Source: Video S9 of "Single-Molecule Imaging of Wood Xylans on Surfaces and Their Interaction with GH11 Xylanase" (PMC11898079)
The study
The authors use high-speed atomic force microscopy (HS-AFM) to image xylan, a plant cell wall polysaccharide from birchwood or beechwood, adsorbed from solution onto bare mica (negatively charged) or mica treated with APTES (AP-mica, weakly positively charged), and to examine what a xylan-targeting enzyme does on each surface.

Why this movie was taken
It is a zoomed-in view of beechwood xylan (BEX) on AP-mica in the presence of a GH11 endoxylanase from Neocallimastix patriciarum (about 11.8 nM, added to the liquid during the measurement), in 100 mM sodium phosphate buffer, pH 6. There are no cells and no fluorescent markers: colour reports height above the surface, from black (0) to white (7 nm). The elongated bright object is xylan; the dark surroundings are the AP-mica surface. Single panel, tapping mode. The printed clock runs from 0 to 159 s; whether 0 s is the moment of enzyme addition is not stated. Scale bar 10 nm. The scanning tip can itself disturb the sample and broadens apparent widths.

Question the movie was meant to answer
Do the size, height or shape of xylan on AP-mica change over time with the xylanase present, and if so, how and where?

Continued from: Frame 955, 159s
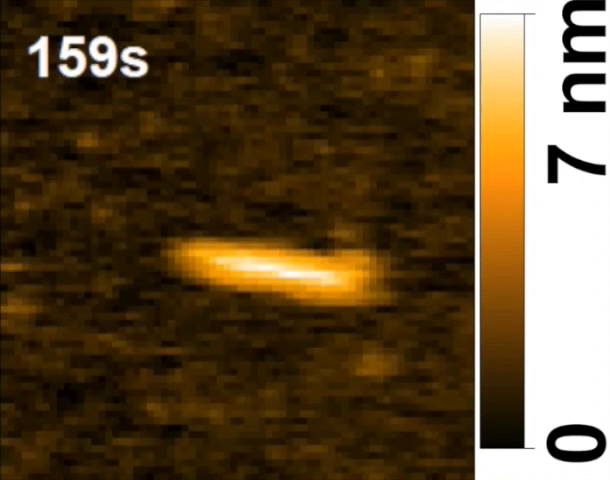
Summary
Beechwood xylan chains associate into a compact particle, probably held on weakly positive AP-mica by their acidic side groups. GH11 xylanase must bring an exposed backbone into its cleft to cut it, and needs a short unsubstituted stretch (PMC12316802), so packing and surface contact should limit access.

The aggregate remained one piece for 159 s. Its thick end loosened from about 38 s, showed a looped extension at 48–49.5 s, a compact body just off that end at 50.25–51.75 s, and a fork at 52–54.5 s. From 65 s a low body, and from 76 s repeatedly an arm, stood at its flank, probably a tethered chain bundle, hook-like at 136.75 s. The whole particle turned by about 22° between 61.5 and 62.5 s and returned by 63 s, probably pushed by the tip. Low bodies, either enzyme or xylan pieces, settled nearby from 21 s; some stayed for about 90 s. Apparent splits at 117 and 140.75 s reversed within a second and were tracking errors.

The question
The movie answers partly. Shape changed, mainly at the thick end (38–54.5, 65–92.75, 136.75 s). The outline also shrank: about 41 nm long and 9 nm wide at half height in the first 18 s, 35–37 by 4 nm at 122–141 s, 40 by 7 nm at 152–156 s, and 35 by 6 nm at the end. The largest width changes were abrupt, at 18.5, 26.5 and 141.25 s, and neighbouring bodies tended to broaden and narrow with the aggregate, so tip contact explains much of them. A modest real loss from the edges or the ends remains possible.

Absolute height cannot be compared between images, because each is scaled to its own lowest and highest points; the constant 6–7 nm crest is therefore not evidence of stability. Relative to a body that stayed beside it from 21 to 109 s, however, the crest kept about the same height. Its highest part, first near the thick end, later lay toward the middle, consistent with chain repacking. With one particle and no enzyme-free control here, none of these changes can be assigned to xylanase.

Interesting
First, the thick end repeatedly frays and its arm returns at one site, suggesting weak packing where chains might become accessible to enzyme. The body off that end at 50.25–51.75 s is the best candidate for a released piece, but an enzyme landing would look alike. I am moderately confident in a tethered bundle, but not that GH11 created it. Imaging without enzyme, with catalytically inactive GH11 and at different tip forces would separate these causes.

Second, the aggregate turned as a unit during one scan, held that pose for about a second and swung back, and it bowed at 124–126.75 s. Cohesion between chains may exceed their grip on AP-mica. Confidence is moderate for the turn and low for the bowing, where scan distortion may contribute. Varying salt, scan direction and force, and comparing xylans with different side-group content, would test this.

Third, nearby bodies differ in residence: one beside the tapering end lasted from 21 to 109 s and another from about 17 to 112.75 s, while others stayed only seconds. The first was probably picked up by the tip and set down about 32 nm away within one scan, and the body then at that site was swept off at 116.75 s, so residence here partly measures tip disturbance. Enzyme adsorbed on AP-mica could be diverted from xylan, or the bodies could be xylan pieces. Enzyme-only and xylan-only AP-mica surfaces, or labelled enzyme with correlated fluorescence, would help.

